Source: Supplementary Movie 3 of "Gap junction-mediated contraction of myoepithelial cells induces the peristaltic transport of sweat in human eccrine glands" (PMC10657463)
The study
The authors isolate living eccrine glands from human skin, stain them and film them in 3D by confocal microscopy, to study how the coiled part of the gland behaves when given drugs that mimic or block nerve signals.

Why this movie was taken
A gland is treated with pilocarpine, a cholinergic agonist, in KRS, a salt solution containing divalent ions; related movies used solution without calcium and magnesium. Upper row: actin filaments (Acti-stain 488, a fluorescent phalloidin). Lower row: nuclei (Hoechst 33342). Left column: original images. Right column: colour-aberration images, with the starting image in green and the current one in magenta; full overlap looks white, and brightness changes can also alter the colour. In the paper, actin-rich spindle-shaped cells are myoepithelial cells of the secretory duct. Printed clock 00:00 to 32:30 (min:s), about 30 s per frame. Pilocarpine was generally added 3 or 10 min into recording; which applies here is not stated. No scale given.

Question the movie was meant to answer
Do the actin-stained cells and the nuclei change position after pilocarpine in this solution, and if so when, where and how much?

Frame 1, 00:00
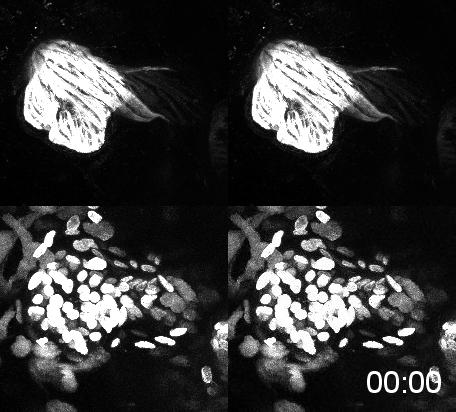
This is the secretory coil of an eccrine gland, a tubule of fluid-secreting cells wrapped by myoepithelial cells, which are epithelial cells packed with contractile actin and myosin. In skin, sympathetic nerves release acetylcholine onto muscarinic receptors. Calcium then rises in the secretory cells, driving ion and water transport into the lumen, and in the myoepithelial cells, where it activates myosin. Pilocarpine stands in for the nerve. Because KRS supplies divalent ions, including the calcium that sustains such signals and supports cell adhesion, the experiment asks whether this sheath shortens and carries the underlying nuclei with it.

At the start, the myoepithelial cells form a nearly continuous sheath of closely packed, roughly parallel spindles, whose direction changes where the tubule appears to fold. Phalloidin labels them intensely, while a fainter striped stretch continues beside the bright segment; it is probably deeper or less stained, since phalloidin enters living cells poorly. Crowded rounded and oval nuclei occupy the same segment and probably include both secretory and myoepithelial cells. The scattered elongated nuclei beyond the sheath may belong to surrounding stroma. The comparison is wholly white because this is its own reference, so it sets the resting position but cannot yet reveal tone or movement.

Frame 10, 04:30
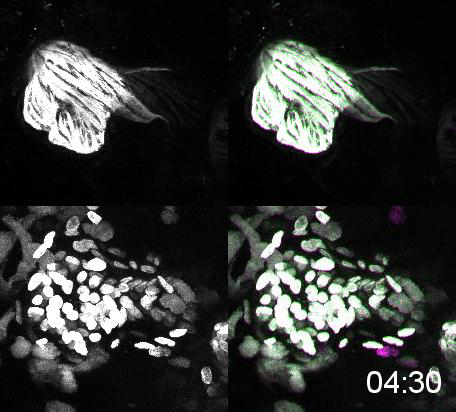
The myoepithelial sheath is holding its resting length, with no contraction by 04:30. Its spindles keep their spacing and direction, and their length changes by no more than about 0.1%. The sheath, the gland nuclei beneath it and the elongated nuclei outside instead creep together by about a twentieth of a nuclear length, as drift of the whole preparation would produce. Phalloidin and Hoechst both dim slightly, probably through bleaching. If pilocarpine was added at 3 min, the coil has not visibly responded in the first 90 s; if at 10 min, this is all baseline.

The obvious change lies outside the sheath. A nucleus beside the row of elongated nuclei, only faintly visible at the start, brightens steadily from about 01:30 to 02:00, and a second faint body far from it brightens in parallel. Two separate, probably stromal, nuclei rising together while their neighbours dim suggests a slow change in focus bringing them into the imaged depth. Dye entering leaky cells is still possible but would not explain the parallel rise. Their onset before 3 min makes a drug effect unlikely.

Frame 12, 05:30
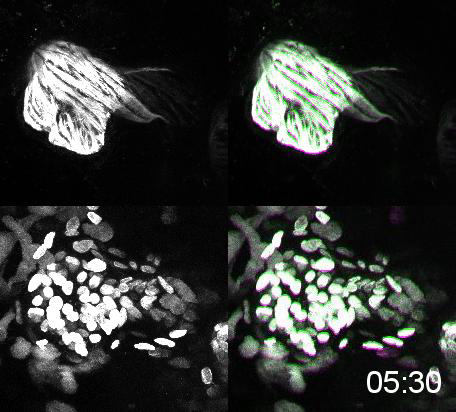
The coil starts to move between 05:00 and 05:30, and it does not move as one piece with its surroundings. The bright myoepithelial sheath and the gland nuclei near the fold step toward the fold's outer edge by roughly a twentieth of a nuclear length, in 30 s nearly as far as the earlier drift went in five minutes. One row of elongated nuclei alongside takes a similar step, but the row on the opposite flank, the faintly stained tail of the sheath and an isolated nucleus in the stroma hardly move. A simple stage shift should carry them all equally, so the tissue itself is probably being tugged or tilted, although motion during the scan could add some unevenness. Spindle spacing and curvature are preserved, so the visible sheath has not measurably shortened. The onset would suit pilocarpine added at 3 min, but not at 10.

The stromal nucleus that had been brightening loses much of its signal in the same step, and the faint body farther out also dims. DNA-bound Hoechst would be unlikely to leave two separate cells together that fast, so these nuclei probably lay at the limit of the imaged depth and have dropped out of it.

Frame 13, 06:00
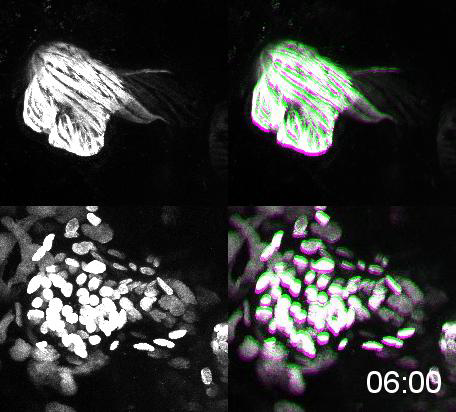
The secretory coil makes its largest move of the shift in this half minute, still without clear shortening. Sheath and gland nuclei advance together and now lie about a fifth of a nuclear length from where they were at 05:00. The motion fades with distance from the bright sheath: the elongated nuclei on one flank nearly keep up, those nearest the far end of the coil move only about a third as far, and distant stroma less still. The coil is therefore swinging and deforming the loose tissue around it. Length along the spindles falls by at most about 0.3%, too little to separate from distortion by motion during the scan.

Gland nuclei also gain nearly a fifth in Hoechst signal, while stroma gains less and the bright phalloidin sheath does not brighten. New dye would hardly enter so fast. A change in depth as the gland moves is likely, and a change in the nuclei themselves is possible.

In the study's companion recordings, a gland given pilocarpine also shifts abruptly and unevenly with a Hoechst rise, whereas an untreated gland and one pretreated with atropine drift only slowly and show no such rise. If the drug went in at 3 min here, a pull from a contracting stretch of coil is thus the likelier cause; settling after the addition remains possible.

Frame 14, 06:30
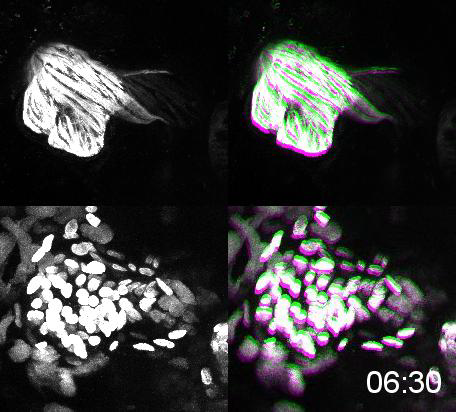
The coil reaches the far point of its swing. The sheath and its nuclei gain only another twentieth of a nuclear length, so they now lie about a quarter of a nuclear length from their position at 05:00, and the abrupt phase has taken about 90 s. Leading and trailing margins advance almost equally, and length along the spindles stays within about 0.2% of rest, so this stretch of sheath is displaced without clear shortening.

The mismatch with the surroundings is now at its clearest. The elongated nuclei near the far end of the coil barely move in this step, while those on the opposite flank go with the gland. Across the field the tissue has turned by about half a degree about a point beyond that end, with some shear. This is how a segment would move if pulled or tilted by its neighbours, and not how a stage shift would move it. Hoechst in the gland nuclei rises again.

Strong contraction of this sheath should instead bunch its nuclei and bend or shorten its spindles, which is not seen. The pull, if there is one, probably comes from coil outside or beneath the imaged stretch.

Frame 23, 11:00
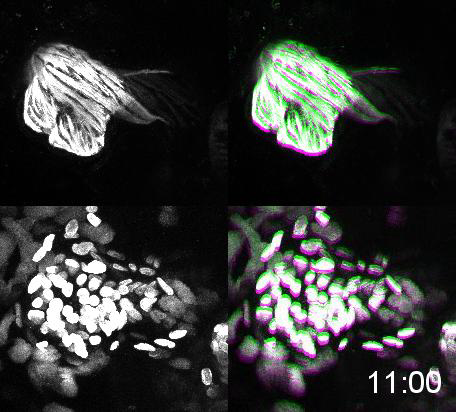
The coil has passed its farthest point, reached at 06:30, and is slowly easing back. By 11:00 the sheath has given up about a sixth of its displacement from the start. Its lead over the distant stroma has fallen by roughly a third, partly because the stroma is itself creeping forward again. A fast shift followed by slow relaxation fits a pull that is gradually released, or tissue recoiling after a disturbance, better than a displacement that simply holds. In the companion pilocarpine recording the shift also fades over several minutes.

The myoepithelial cells show no sustained shortening: length along the spindles is within about 0.1% of rest, and the gland nuclei keep their neighbours. Hoechst in the gland nuclei peaks at about 07:00–08:00, roughly a third above its level at 05:00, then fades. If pilocarpine went in at 3 min, the abrupt shift began 2 to 2.5 min later; if at 10 min, no new movement has followed in the first minute.

Phalloidin keeps dimming in the bright sheath, probably through bleaching, making the spindles look more separate without their moving apart. Outside the coil, a faint Hoechst-stained body emerges from about 09:00 to 10:00 and another strengthens near the elongated nuclei, probably stromal nuclei drifting back into the imaged depth.

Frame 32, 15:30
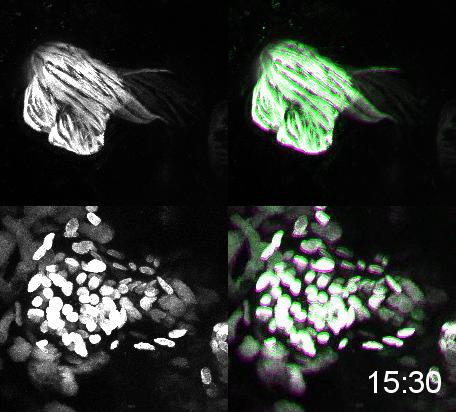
The coil moves a good part of the way back toward its starting position, and its myoepithelial cells still show no clear contraction. The return quickens between about 12:30 and 15:00. The distant stroma steps back too, by about half as far, so part of this is drift of the whole preparation. The rest is real relative motion: the gland's lead over the stroma keeps shrinking, to under half its peak by 15:30. The gland's nuclei return with the sheath and keep their neighbours, and spindle length stays within about 0.2% of rest. This looks like a pull on the segment being released or the tissue recoiling elastically, rather than a shortened sheath re-extending.

Two faint Hoechst-stained bodies outside the coil, one beyond it and one beside the elongated nuclei, fade between about 12:30 and 14:00. They began the same fade about seven minutes earlier, at 05:30, which suggests a repeating change in focus rather than dye leaving cells. No jump in gland displacement or gland Hoechst accompanies this second fade, so focus alone does not explain the shift at 05:30.

Phalloidin dims further without the spindles rearranging, most likely through bleaching. Even if pilocarpine was added at 10 min, this segment has now gone over 5 min without visible shortening.

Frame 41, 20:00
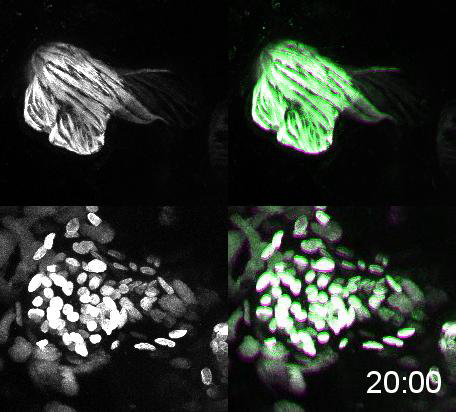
The myoepithelial sheath keeps its length and shape from 15:30 to 20:00. Gland and stroma first creep forward slightly together, until about 18:30–19:00, and then begin to step back, so the sheath's net position changes little. Beneath this shared wavering the gland continues to realign with its surroundings: its lead over the distant stroma falls to about a fifth of its peak by 20:00. The spindles keep their curvature, and the nuclei keep the same neighbours without bunching. By now even the later addition time would mean about 10 min in pilocarpine, so a delayed contraction of this segment looks less likely, although its drug exposure and ability to contract are not tested here.

Phalloidin dims a little further and the gaps between spindles look darker, as bleaching would produce without actin being lost. Near the sheath's fold, an overexposed pair of overlapping nuclei separates more clearly as Hoechst dims; their shared boundary was already there, so this is not a division. A faint body outside the coil strengthens until about 18:30–19:00 and weakens by 20:00, the third such cycle, again suggesting a nucleus wavering at the edge of the imaged depth.

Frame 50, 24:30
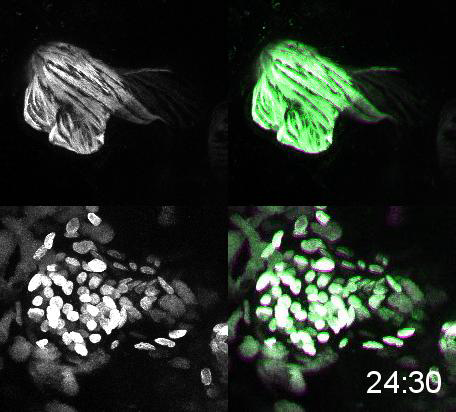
The gland finishes realigning with the stroma between 20:00 and 24:30, while its myoepithelial sheath still does not shorten. Sheath and gland nuclei move back by about a twentieth of a nuclear length until about 22:00, then hold nearly still as the distant stroma creeps forward. By about 23:00 the offset between them, which opened at 05:30–06:30, has closed. A fast shift undone over some 16 min is much slower than a mechanical jolt would usually take to recover, but would suit a slowly waning pull or a viscous, yielding matrix.

The spindles keep their length, curvature and meeting points at the fold, and the nuclei hold the same neighbours. Even with the later addition time, the coil has now had over 14 min in pilocarpine, so a slow, late contraction here looks increasingly unlikely. This cannot distinguish unresponsive cells from poor drug access, or from fluid secretion, which these stains do not report.

Phalloidin dims further along the spindles, and Hoechst continues the decline it has shown since about 08:00. Cell positions and outlines are preserved, so bleaching is more likely than loss of actin or DNA. The faint body outside the coil weakens around 21:30–22:00 and returns by 23:00–24:30, which again fits a nucleus wavering at the edge of the imaged depth.

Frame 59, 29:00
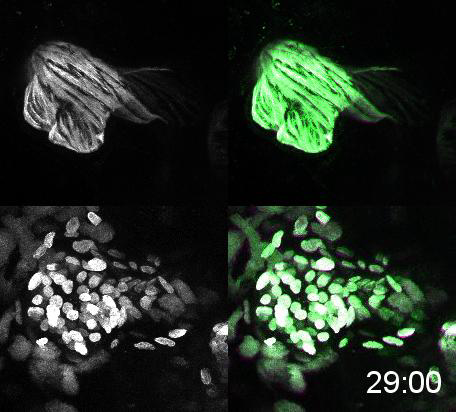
The coil steps back a little beyond the position it held just before the 05:30 shift, still without its myoepithelial cells shortening. The return starts at about 26:30–27:00 and by 29:00 has carried the sheath nearly a tenth of a nuclear length. The nearer elongated nuclei follow about half as far and the distant stroma hardly at all. The gland is now slightly displaced the opposite way relative to the stroma, so not all of its backward motion can be recovery from the earlier shift; the gland is probably also creeping slowly within its soft surroundings. Spindle length remains within about 0.3% of rest, and nothing bunches or re-extends as it would if a contracted sheath were relaxing.

The faint Hoechst-stained body beyond the coil weakens by 27:00 and is nearly gone by 28:00, while another beside the elongated nuclei also fades. Their loss, seven minutes after the previous one, again fits a cyclic change in focus.

Phalloidin continues to dim along unchanged spindles, probably through bleaching. Even with addition at 10 min, this sheath shows no visible contraction after about 19 min.

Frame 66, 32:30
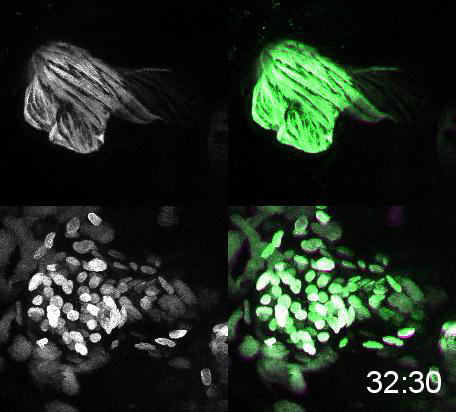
The myoepithelial sheath ends the recording at essentially its resting length. From 29:00 to 32:30 its spindles keep their curvature and meeting points at the fold, and the gland nuclei keep the same neighbours. The only motion is a forward creep of about a twentieth of a nuclear length, shared by the gland and the distant stroma, so it reflects drift.

Outside the coil, a faint Hoechst-stained body reappears between about 30:00 and 31:00 and persists, while another near the elongated nuclei strengthens. This is the start of another of their seven-minute cycles, so they are most likely nuclei crossing the edge of a slowly wavering focus, not cells progressively taking up dye.

Over the whole movie, the one abrupt displacement ran from about 05:00 to 06:30, reached a quarter of a nuclear length, differed between gland and stroma, and was undone slowly. Its timing would suit pilocarpine added at 3 min, and no comparable shift follows 10 min. The coil therefore probably moved in response to the drug, pulled by tissue outside this stretch or at another depth. In-plane length along the imaged spindles never fell by more than about 0.3%, so this sheath itself shows no measurable contraction. Calcium signalling and secretion went unmeasured.

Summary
In the eccrine secretory coil, spindle-shaped myoepithelial cells wrap the fluid-secreting cells. Acetylcholine, or pilocarpine in its place, is known to raise calcium in the gland, driving secretion and potentially myosin-based contraction of the sheath. Here the sheath held its resting shape through 05:00, while the whole field crept together by about a twentieth of a nuclear length. Between 05:00 and 06:30 the spindles and the nuclei beneath them moved together toward the outer edge of the fold, by about a quarter of a nuclear length. Some neighbouring, probably stromal, nuclei moved less than half as far, so the tissue swung and sheared and was not simply shifted with the stage. Hoechst in the gland nuclei rose by about a third by 07:00, more than in the stroma. The gland's lead over the stroma then shrank steadily, closing by about 23:00, and by 29:00 the gland sat slightly to the other side. Throughout, in-plane length along the spindles stayed within about 0.3% of rest, and nuclei kept their neighbours. The visible coil was therefore displaced rather than measurably shortened, probably by a pull from coil elsewhere. Faint nuclei outside the coil appeared and vanished every seven minutes, most likely through cyclic focus drift. Phalloidin dimmed throughout, and Hoechst dimmed before and after its rise, most likely from bleaching.

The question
Yes, both the actin-stained cells and the gland nuclei changed position. The shift began at 05:00–05:30, was greatest at 06:30 along the fold and over most gland nuclei, and reached about a quarter of a nuclear length (about a third counting earlier drift). It eased slowly, with the offset from the stroma gone by about 23:00. The 06:00 and 06:30 frames show it best; 24:30 and 32:30 show the recovery. A response to pilocarpine is likely if it was added at 3 min. In the companion recordings, a pilocarpine-treated gland shows a similar abrupt, uneven shift with a Hoechst rise, while a gland without the drug and an atropine-treated one show only slow drift. The link is not proven: the shift would precede addition at 10 min, it began as the focus was changing, and there is no matched vehicle control. Contraction of this sheath was not seen, though shortening in depth or outside the field would be missed.

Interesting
1. Gland nuclei moved farther than some neighbouring elongated nuclei and realigned over about 16 min. A contracting segment out of view may pull the coil through compliant stroma and then relax. Confidence is high that the motion differed, moderate on the cause. Track nuclei in 3D over a larger field, with vehicle addition, atropine and a myosin inhibitor.

2. Hoechst rose in the gland nuclei as they moved, but the bright phalloidin sheath did not brighten, and later focus cycles brought no such rise. Nuclei may have moved to a better-imaged depth, or changed in dye binding or compactness as the cells responded. The rise is clear; its meaning is a guess. Test with full stacks and a second, DNA-independent nuclear label.

3. Phalloidin staining drops sharply between the bright sheath and the faint striped stretch. The bright cells may be more permeable, perhaps damaged, or simply shallower. Phalloidin also stabilises actin filaments, so it could limit contraction. The contrast is clear; its meaning is a guess. Test with a membrane-integrity dye and a phalloidin-free live label.

